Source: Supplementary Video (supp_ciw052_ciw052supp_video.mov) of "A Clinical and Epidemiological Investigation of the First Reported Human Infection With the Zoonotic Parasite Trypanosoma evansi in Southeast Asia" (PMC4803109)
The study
The authors investigate the illness of a 38-year-old woman in southern Vietnam who came to hospital with 18 days of fever, headache and joint pain. They use blood microscopy, PCR, serology, tests of a human serum protein, and sampling of farm animals near a place she had visited.

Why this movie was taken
It accompanies the direct microscopic examination of the patient's blood, done alongside Giemsa-stained blood films that were checked for malaria and other blood parasites. It appears to be an unstained wet preparation of whole blood in transmitted light, in a single colour panel; there is no fluorescent marker, and the colours are not a reporter. The text does not say which blood sample was filmed (probably the first admission), the objective, the frame interval or the scale. No clock or scale bar is visible in the first and last frames. The view differs between these two frames, so the field may have been moved or refocused.

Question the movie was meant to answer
What is present in the patient's fresh blood besides blood cells, if anything, and does anything move on its own?

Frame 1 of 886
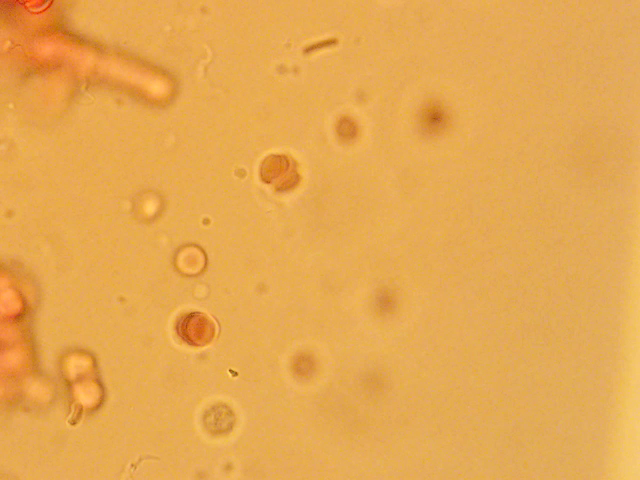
This is a drop of the patient's fresh blood, in which living cells are suspended in plasma and hemoglobin provides much of the contrast. Red cells carry oxygen as flexible biconcave discs; one lies flat with its rim and center visible, while others overlap in small groups. The short, straight rod near the upper aggregate is about as long as that flat cell is wide, so it is probably a red cell seen on edge. Thick, column-like aggregates look like rouleaux, red cells stacked face to face. In other inflammatory illnesses, raised fibrinogen and immunoglobulins promote such stacking, which would fit 18 days of fever, but slow settling in a wet mount also produces it. The colorless, granular round cell below the overlapping red cells is probably a leukocyte, and the smallest round bodies may be platelets.

The preparation asks whether anything else lives in this plasma. An extracellular blood parasite would reveal itself by swimming and by jostling red cells, which a fixed Giemsa film cannot show. The serum protein test suggests the authors also suspect a failure of innate defense; human APOL1, for example, normally lyses most animal trypanosomes, and one Indian patient with T. evansi lacked it (PMC3772015).

At this moment, a few faint, wavy threads lie between the cells, notably near the upper aggregate. They could be slender flagellates, but fibrin strands or debris remain possible. One still frame cannot establish self-propulsion.

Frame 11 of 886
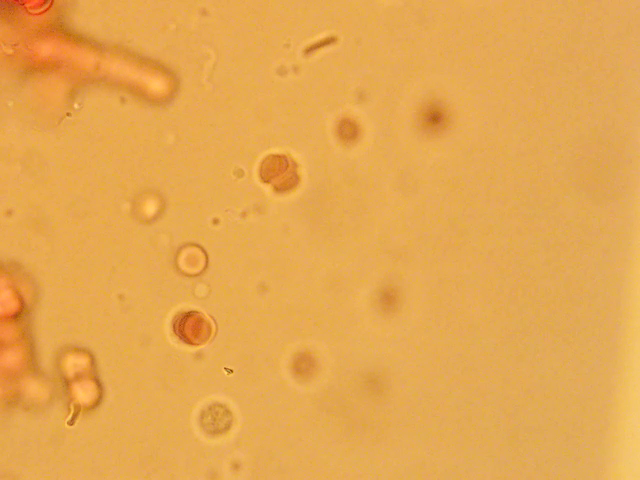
Some of the wavy threads now behave like living, motile cells. The thread beside the upper red cell aggregate changes its bends and shifts along the underside of the stack, while the one near the field's lower edge vanishes within a few frames. A faint wavy form also appears among the small bodies below the cleft red cell group. Neighboring red cells and the granular leukocyte barely move over the same interval, so bulk plasma flow or stage drift cannot explain this. Anchored fibrin is now less likely for these threads, although a focus change could contribute to their fading.

Slender, undulating bodies fit extracellular flagellates, probably trypanosomes, whose dynein-driven flagellum is known to bend the whole cell through plasma. No nucleus, kinetoplast or undulating membrane is resolved, so species identification is impossible here.

By contrast, the rod-like, probably edge-on red cell and the small angular particle only turn slightly, as expected from Brownian motion, and the small dark body's short shift could be passive jostling.

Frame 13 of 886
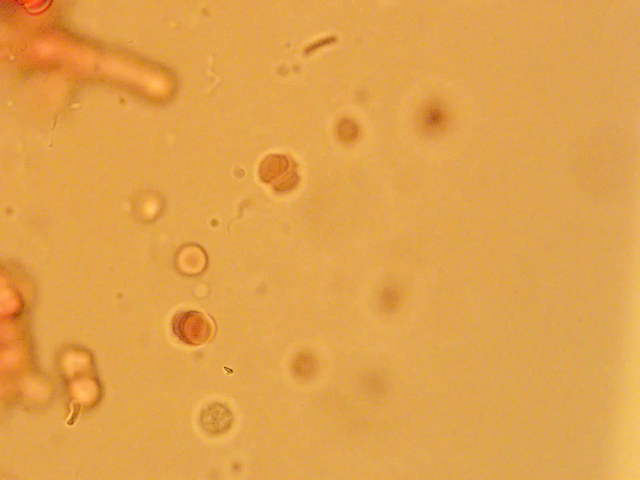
At least three slender organisms are now bending independently, which strengthens the case for self-propelled flagellates. Below the cleft red cell pair, one swings from a nearly crosswise, broken outline to a continuous oblique curve, with a thicker part near the red cells and a fine tapering end pointing away. That shape would suit a trypanosome body continuing into a free flagellum, though the junction is not resolved. Some of the specks I treated as separate small bodies there were probably parts of this organism passing through focus.

Under the upper aggregate, another organism extends a fine, almost straight process into the plasma, while the one beside the aggregate's tip kinks more sharply and shifts slightly. Neighboring red cells keep their positions and sharpness, so drift or refocusing of the whole field cannot explain these differing changes. Probably each flagellum is generating its own bending waves, but too few frames separate these views to follow a wave or establish swimming direction.

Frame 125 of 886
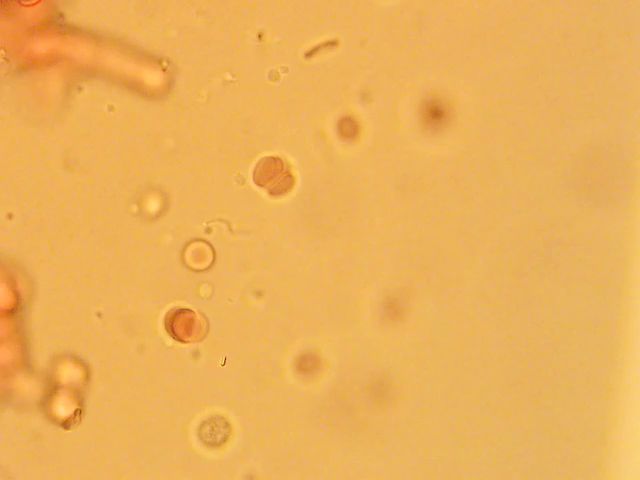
The flagellates are swimming among the blood cells, and one can now be followed past a red cell. It approaches the flat red cell from the side of the cleft pair, bends along that cell's rim between about frames 29 and 43, and leaves on the far side, covering roughly three red cell diameters while the red cell stays put. That is net travel, not just bending in place. Other wavy bodies come and go above the flat cell while it stays sharp, and at one point at least five profiles are visible, suggesting many parasites, although bends crossing focus could split one organism into several.

Parasites probably also move loose cells. A thread lies at one end of the edge-on red cell while that cell tips crosswise and then recovers. Another thread reaches the red cell pair beside the lower stack, and the pair then rolls into a new position. The repeated swinging seen here is not real: from about frame 45 the file mixes moments some 26-32 frames apart, and grouping views by lighting leaves one turn of each. African trypanosomes are known to displace red cells without deforming them (PMC3499580), but local flow could also contribute.

The leukocyte stays rounded, with no visible engulfment. Which end of the organism leads cannot be determined.

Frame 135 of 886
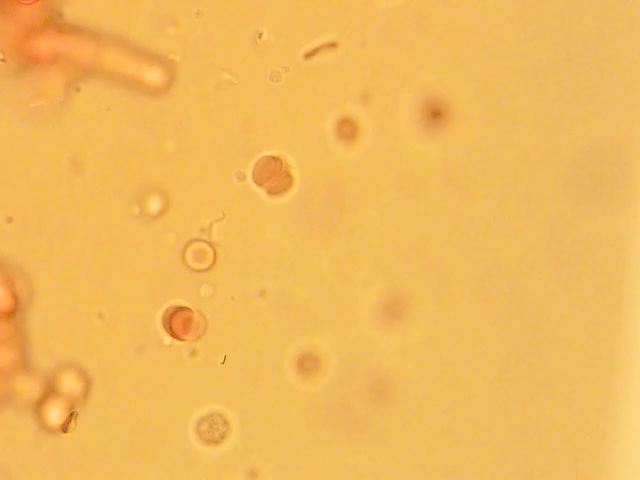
A flagellate keeps working just above the flat red cell, bending rather than travelling far. In views that share one focus it lies crosswise, curls into a tight coil, and forms an S whose lower end meets or overlaps the red cell's edge. That red cell hardly shifts, so the organism is probably generating the bends itself. The contact could be brief collision or attachment, and there is no sign of entry, consistent with an extracellular parasite.

The middle views belong to another moment and focus of the recording, so the order of these shapes is uncertain. In them a wavy body lies between the flat cell and the cleft red cell pair, but it cannot be matched to the coiling one, and at least two long wavy bodies appear beside the upper aggregate. The flat red cell looks plain there instead of bright and thick-rimmed, which shows that the parasites occupy several depths. The red cell pair by the lower stack also has a different posture in those views; this is a difference between two moments, not a swing and return.

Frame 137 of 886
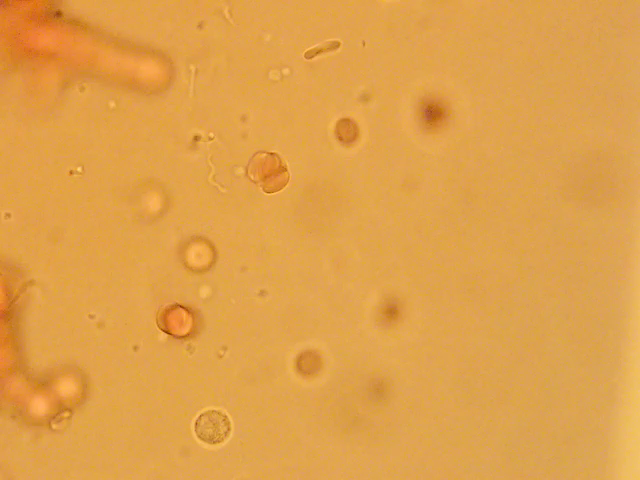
A flagellate lies in open plasma beside the cleft red cells as a long, thin body carrying several alternating bends. That form fits bending waves along its length, powered in known flagellates by axonemal dynein, although a single view cannot show which way the waves travel.

This view belongs to a different moment and focus of the recording, so the S-shaped organism's absence beside the flat red cell does not show that it left: that red cell has blurred while the leukocyte's granular texture has sharpened. At this depth the cleft group resolves into at least three closely apposed red cells, and the rod shows a smooth, thick-ended outline, which supports a biconcave red cell seen on edge.

Other thin profiles lie near the tip of the upper aggregate and above it, and a straighter one projects from the lower stack, again suggesting several parasites at different depths. The red cells' changed positions and overlap built up between the two moments, so they give no evidence of a sudden push, and no speed can be judged.

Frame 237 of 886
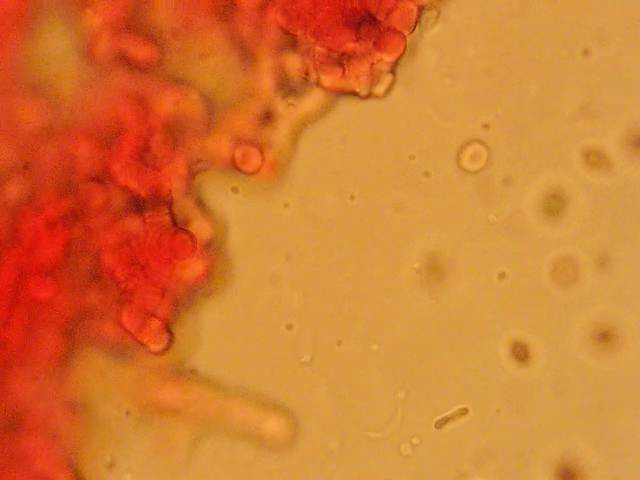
The flagellates keep moving through the plasma while the observer moves to a neighbouring area containing a much larger red cell mass. The upper stack, the edge-on red cell and its two small round neighbours shift together, so this mass came into view and did not form now; a few views of the old field are simply out of order. The first leukocyte leaves the field, and a different round cell enters from the other side. A view at another focus resolves the stack's tip as a segmented column, supporting rouleaux; the irregular mass is probably a rouleaux network, although antibody-driven agglutination cannot be excluded.

Against these landmarks, the parasites rearrange. About four thin, differently bent profiles gather near the cleft red cells. A flagellate curls against one end of the edge-on red cell and stays beside it through several views, and that cell lies more steeply while its round neighbours keep their places, so the parasite probably turned it. Several profiles then appear in the plasma above the stack, and finally one faint curved body lies beside the same cell. Changing arrangement while passive bodies keep their spacing supports self-propulsion. Fewer visible profiles at the end need not mean fewer parasites, since many may lie out of focus or behind the dense red cells. None is seen entering a clump or being trapped.

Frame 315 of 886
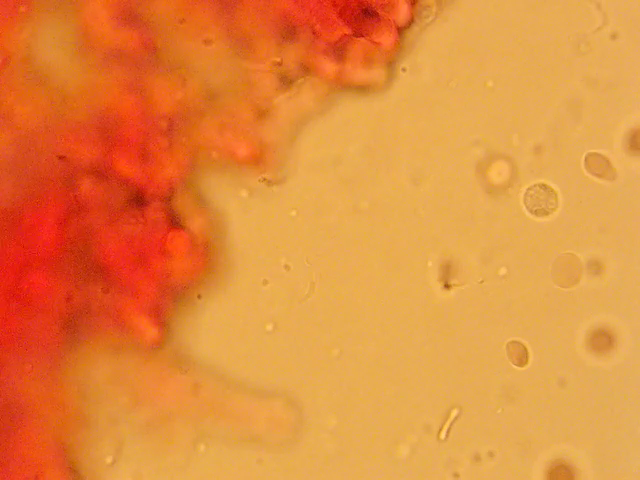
Flagellates keep churning the plasma, and one seems to be wrestling with a small dark body in the open plasma. That body appears as a stretched shape with a thread at one end, a crumpled form and a compact oval, and now stands upright with a fine thread extending sideways from its base. Nearby red cells stay in place, so bulk flow is unlikely. An attached or entangled parasite probably turns it, but overlap is possible; the body may be a deformed red cell or platelet clump.

The granular leukocyte now visible is not the first one, which left during the move. In views where it is sharp, the round red cell beside it is a blur, and where that red cell is sharp the leukocyte is a dark smudge, so the two lie at different depths. No engulfment is visible. Several wavy bodies appear near the leukocyte at one of these depths, supporting parasites at several levels.

The edge-on red cell shows a clear dumbbell profile and lies more steeply, fitting renewed local pushing or flow.

A thin, changing profile recurs in the notch of the red cell mass, so parasites may linger there as well as in open plasma, though these could be different individuals.

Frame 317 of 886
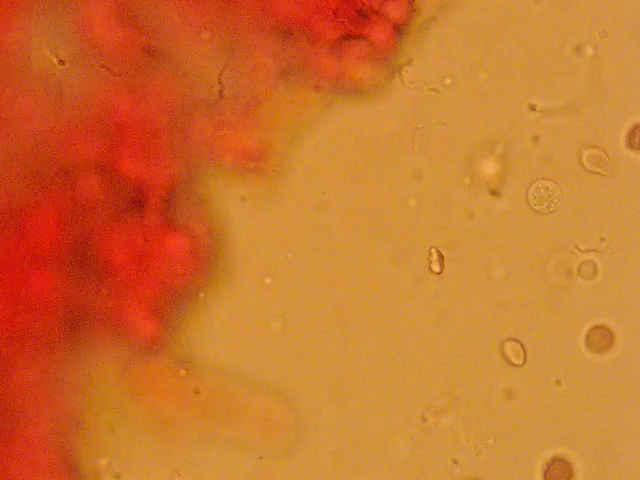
Flagellates occupy plasma layers overlying or underlying the red cell mass as well as the open plasma. Thin, wavy profiles stand out sharply against the blurred red cells, one nearly upright and another lying more crosswise, although none can be said to be inside a red cell. More curved profiles lie at the clump's edge, above the leukocyte and beside the small round cell next to a flat red cell, consistent with many extracellular parasites.

These views match ones about 30 frames earlier in focus, lighting and cell position, so they are out of recording order. They reveal parasites at another level, not a sudden arrival or multiplication, and their speed cannot be judged.

The small dark body appears here as a smooth, indented oval with no clear thread, as it did at this focus before. That favours a tilted or deformed red cell over a platelet clump, but the difference from the preceding view is one of moment and focus, not a sudden change of shape. The leukocyte stays round, with no visible engulfment.

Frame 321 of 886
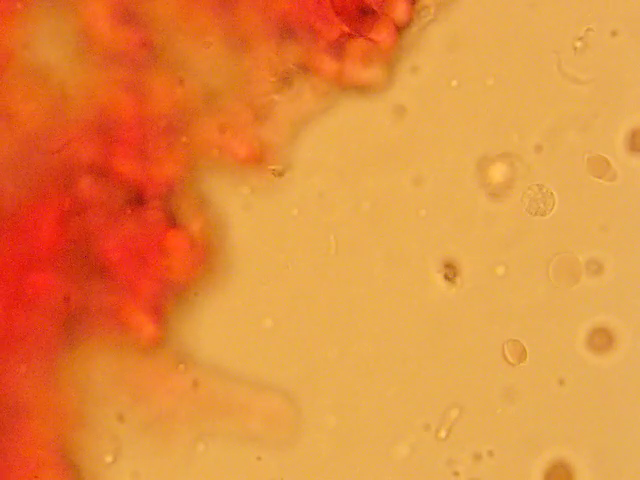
The flagellates at this other depth are bending under their own power. Between two views at the same focus, one in the plasma above the leukocyte differs between a loose, angular outline and a compact wave, the one beside the small round cell between a crosswise curve and an oblique line, and the one over or under the red cell mass between upright and tilted. The red cells and leukocyte hold still, so drift cannot explain these changes, and flagellar beating probably does, whichever view came first.

The last view returns to the focus and lighting seen before this insertion: the flat red cell and the edge-on red cell look as they did, and the profiles across the clump are not in focus. Those parasites have not been shown to leave or die. A curved, slender body and a beaded one appear in open plasma, but cannot be matched to earlier individuals.

The small oval body again looks dark and irregular, so its smooth outline depends on focus and its identity as a red cell is insecure.

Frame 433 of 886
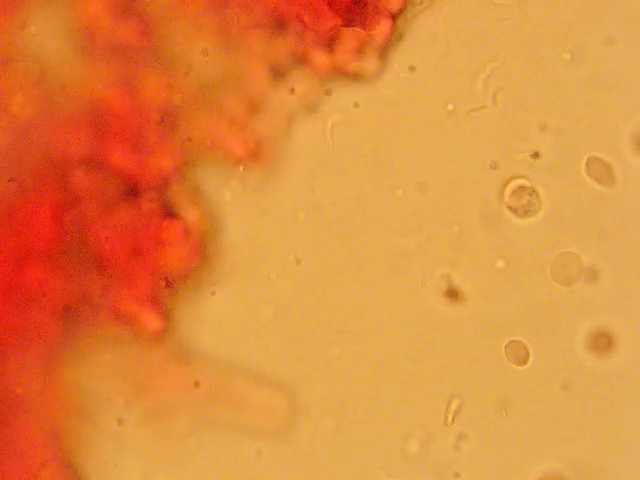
Flagellates keep stirring the plasma, and the round red cell and the second leukocyte have come together in projection. They are clearly separate at first, begin to touch or overlap in the second half of the interval, and end largely superposed, while the flat red cell nearby keeps its place. Both move toward each other. Parasite-driven jostling or local flow probably moves them; slow leukocyte crawling is possible, but it stays round with no visible pseudopod. The two were already at different depths, so the bright crescent at the leukocyte's edge is best read as the red cell lying above or below it, not as engulfment. Separate and overlapping views alternate midway only because the file's frames are out of order.

The small dark body keeps turning and wanders by about a quarter of a red cell diameter, while the oval red cell close by hardly moves. A thread emerges from it in most views, on different sides as it turns. That persistence strengthens the case for an attached or entangled parasite, though successive passers-by remain possible.

Elsewhere, curved and wavy bodies appear in turn above the leukocyte, in the plasma beyond the clump's notch and along its edge. The edge-on red cell has also turned steeper.

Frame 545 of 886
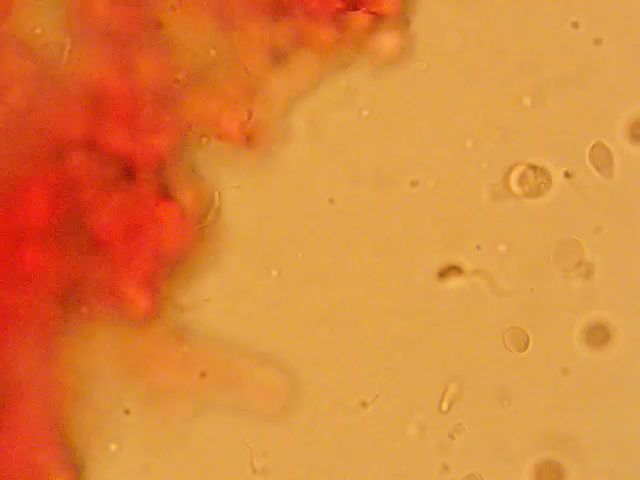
A flagellate now looks firmly linked to the small dark body. That body keeps turning, and from about frame 487 a thread recurs on the side facing the red cells in almost every view, ending as a long wavy tail. Repeated passers-by are therefore unlikely, and an attached or entangled parasite probably swings it about, though the junction is unresolved. Its changing outline need not be deformation: turning and focus can produce it, and African trypanosomes are known to displace red cells without deforming them (PMC3499580). In freshly drawn carp blood, another trypanosome, T. carassii, anchors to red cells or leukocytes by its posterior end with the flagellum free (PMC6759355).

The red cell overlapping the leukocyte slides partly clear, then lies across another part of its edge. With their difference in depth, this supports superposition or loose contact over engulfment. Parasites bending close by may rock the pair, since neighbouring cells move little.

Other flagellates spread across the plasma early on, then one bends beside the edge-on red cell and others appear along the clump's edge and near the rouleaux column. A forked profile above the leukocyte could be two crossing parasites; division cannot be inferred. Late views alternate between this area and the next one along the clump because frames are out of order; the clump itself does not move.

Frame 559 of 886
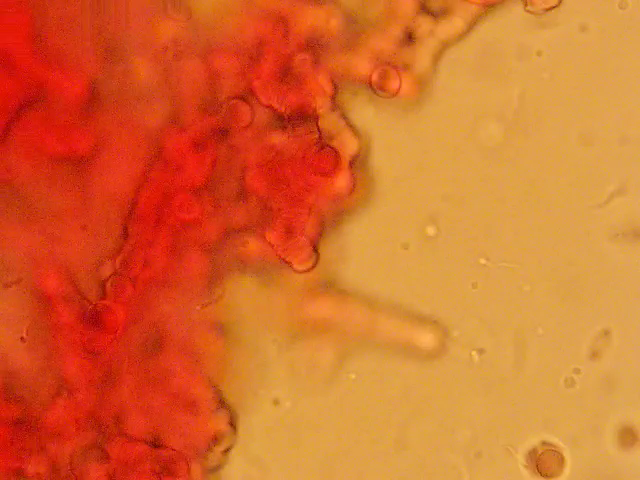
The red cells in this mass are stacked face to face, and that architecture is now clear. The observer has moved along the clump and focused onto its surface, so fine parallel striations cross several lobes and single round discs show at the margin. This strengthens rouleaux over antibody-driven agglutination, although the irregular joining of the stacks means mixed clumping remains possible. The column in open plasma keeps its place beside the clump and stays blurred, so it lies at another depth.

Flagellates remain active in this plasma. Once the focus is steady, one beyond the column's tip opens from an arc into a nearly straight thread with a bright spot at one end, while the adjacent red cells hold still. Another thin profile recurs in the notch between clump and column, supporting lingering or repeated passage there.

The small dark body is now blurred at the field's edge and the leukocyte is out of view, so neither attachment nor engulfment can be followed here.

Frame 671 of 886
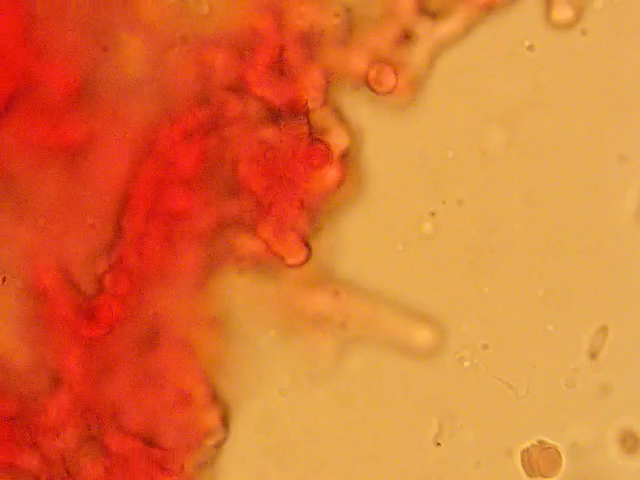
Flagellates are still moving through the plasma beside the red cell mass, with no sign of slowing. Their thin profiles change position and shape from one view to the next: one lies crosswise in the open plasma, short bent ones gather near the small red cell group, and a darker one appears briefly along the clump's lower edge. By the end, a long wavy body extends beyond the column's tip, and another hangs above the red cell group. The clump, column and that group keep their relative places, so self-propulsion remains the best explanation, although individuals cannot be matched across these gaps.

Views at several depths are mixed here, and the clump's striations come and go without any rearrangement of the stacks. The rouleaux are therefore mechanically stable. The small group is the cleft red cell group seen at the start, back in view: it lies at the same distance from the edge-on red cell and two small round bodies, and in sharp focus it is a few closely apposed, flat-sided red cells, probably a short rouleau. The nearby oval body is that edge-on red cell, now tilted enough to show part of its face. It has turned since the first field, but no parasite is seen doing it in this interval.

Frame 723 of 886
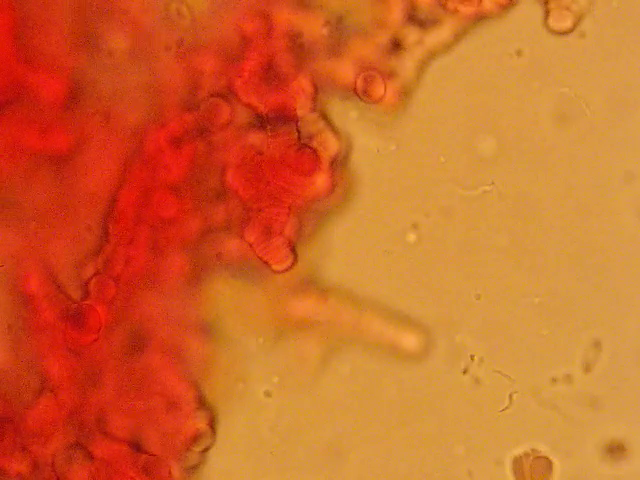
Flagellates keep beating in one patch of plasma between the rouleaux column's tip and the tilted red cell. One appears there repeatedly, sometimes drawn out as a long wavy thread and sometimes folded into a tight, beaded knot, so the granular-looking cluster is probably one or more folded parasites whose bends cross the focal plane, and not platelets or debris. The same individual may be lingering, although successive visitors could look alike. By the end two separate threads lie nearby, one sharply kinked.

In other blood films, trypanosomes alternate between swimming onward and tumbling within about their own length (PMC4752354); this folding almost in place would fit tumbling.

Other flagellates appear in open plasma farther from the clump, including a long one with a bent, thicker end and a fainter curved one. Earlier, short threads come and go near the small red cell group.

The rouleaux hold together, with their striations becoming clearer mainly through focus. The small red cell group ends more fan-shaped, which could reflect tilting or focus rather than parasites prying its cells apart.

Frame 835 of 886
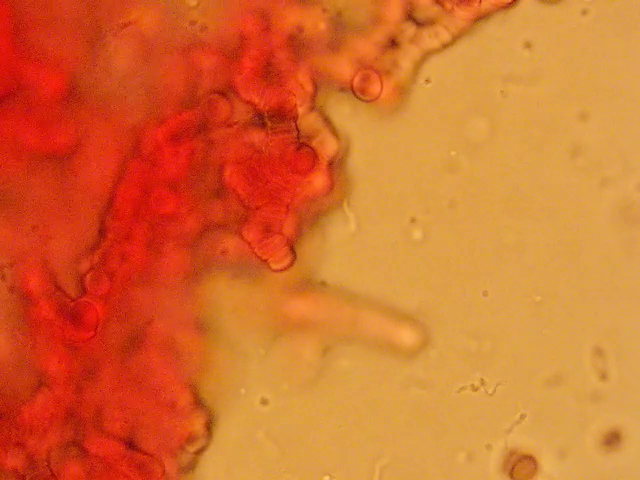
Flagellates are still beating in the plasma, and one has probably pushed the small red cell group. That group keeps its fan of flat-sided cells through most of the interval. Then a thread touches its upper edge, it appears tilted, and it comes to present a rounded disc with a blurred part beside it. Tilted views with the thread in place lie between the two postures, so the group has probably rolled until its short stack is seen nearly face-on; its surroundings stay in focus and no separation is seen. A few late returns to the fan are frames out of order.

Near the column's tip, a flagellate remains in almost every view, knotted, faint or, later, tightly zigzagged, which supports lingering and bending almost in place.

Elsewhere, a forked profile, probably two overlapping parasites, appears and disperses, and a thin body ends beside the clump's edge. The large rouleaux hold their arrangement, so parasite activity visibly disturbs only small, loose cells here.

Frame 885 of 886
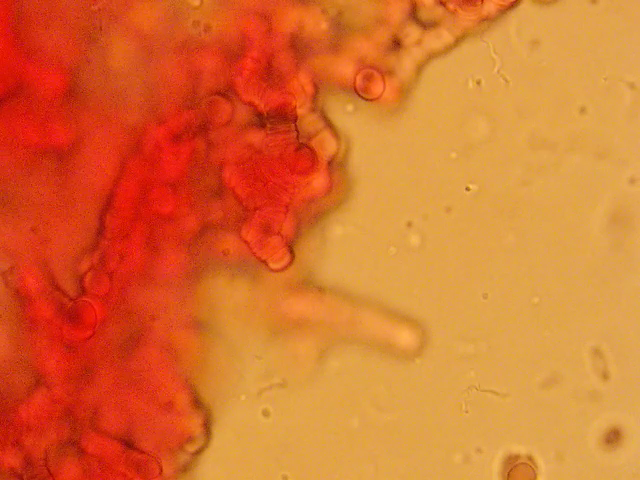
The flagellates are still beating vigorously at the end of the recording, and the steady focus now gives some of the cleanest evidence for self-propulsion. Below the column's tip, one refolds almost in place, from a tight zigzag to an arch, back to waves, then to a sharp bend with a long tail. It is visible in every view and stays within about two red cell diameters, so it is very probably one individual. No anchoring cell or cluster is visible. Beside the clump's edge, a thread curves, turns crosswise, hooks and is hardly visible by the end, while others change shape in open plasma farther out.

The rouleaux keep their arrangement, and the small red cell group mostly keeps its new, face-on posture as threads come and go around it.

Living in the patient's own plasma, these probable trypanosomes are evidently not being rapidly lysed. Weak APOL1 defense or parasite resistance could explain that; motility alone cannot distinguish them or identify the species.

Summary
Fresh blood from the patient contains red cells, granular leukocytes and many slender, extracellular flagellates, probably trypanosomes. By frames 11-13 at least three bend independently while neighbouring red cells hold still, and at about frames 29-43 one swims around the rim of a flat red cell and away, covering about three red cell diameters. In known trypanosomes, a dynein-driven flagellum attached along the body produces such bending; no flagellum, nucleus or kinetoplast is resolved here. Loose cells turn when threads touch them: a red cell seen on edge, a red cell pair beside the lower stack, and later a short rouleau (about frames 819-849). Between about frames 177 and 237 the observer moves to a large red cell mass, where a second leukocyte comes to overlap a red cell at another depth, without visible engulfment. Parasites lie in open plasma and above or below the mass. Striations by frame 559 support rouleaux, which keep their arrangement to the end. Parasites still refold vigorously in frames 835-885. From about frame 45 the file mixes moments some 26-32 frames apart, so its back-and-forth jumps of focus, field and cell position are not biological, and speeds, counts and most tracks are unavailable.

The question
Yes: besides blood cells, the plasma contains numerous thin, wavy organisms that move on their own. The movie answers this clearly for presence and self-propulsion. The best evidence is frames 1-13, the passage around the flat red cell at about frames 29-43, and the steady-focus refolding of one organism in frames 835-885, all beside nearly stationary blood cells. Anchored fibrin, drift, Brownian motion or frame order cannot explain these changes. The movie only partly answers what they are: their form and movement suit trypanosomes, but species needs stained morphology and PCR. It cannot show how the patient became infected or whether her APOL1 was defective, as it was in one Indian patient with T. evansi (PMC3772015).

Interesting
First, a thread stays with a small dark body from about frame 249 to 545 while that body keeps turning and nearby red cells hardly move. A parasite is probably attached to it or entangled. Confidence is moderate, because the junction is unresolved and the body could be a damaged red cell or a platelet clump. T. carassii anchors to carp red cells and leukocytes by its posterior end (PMC6759355). Membrane and platelet labels, with live confocal imaging, would reveal the body's identity and any true junction.

Second, one flagellate bends for at least 50 frames within about two red cell diameters beside the column's tip (frames 835-885). This resembles the tumbling seen in trypanosomes in other blood films (PMC4752354), but confinement or adhesion to the glass could look the same. Confidence is moderate that it is one individual and low for the cause. High-speed, volumetric tracking with and without red cells would test it.

Third, red cells form large, stable rouleaux, and parasites visibly move only small, loose cells. High fibrinogen or immunoglobulin could drive the stacking, but slow settling could too. I am fairly confident of rouleaux, not of the cause. Saline dilution, a direct antiglobulin test and protein measurements would separate rouleaux from antibody agglutination.

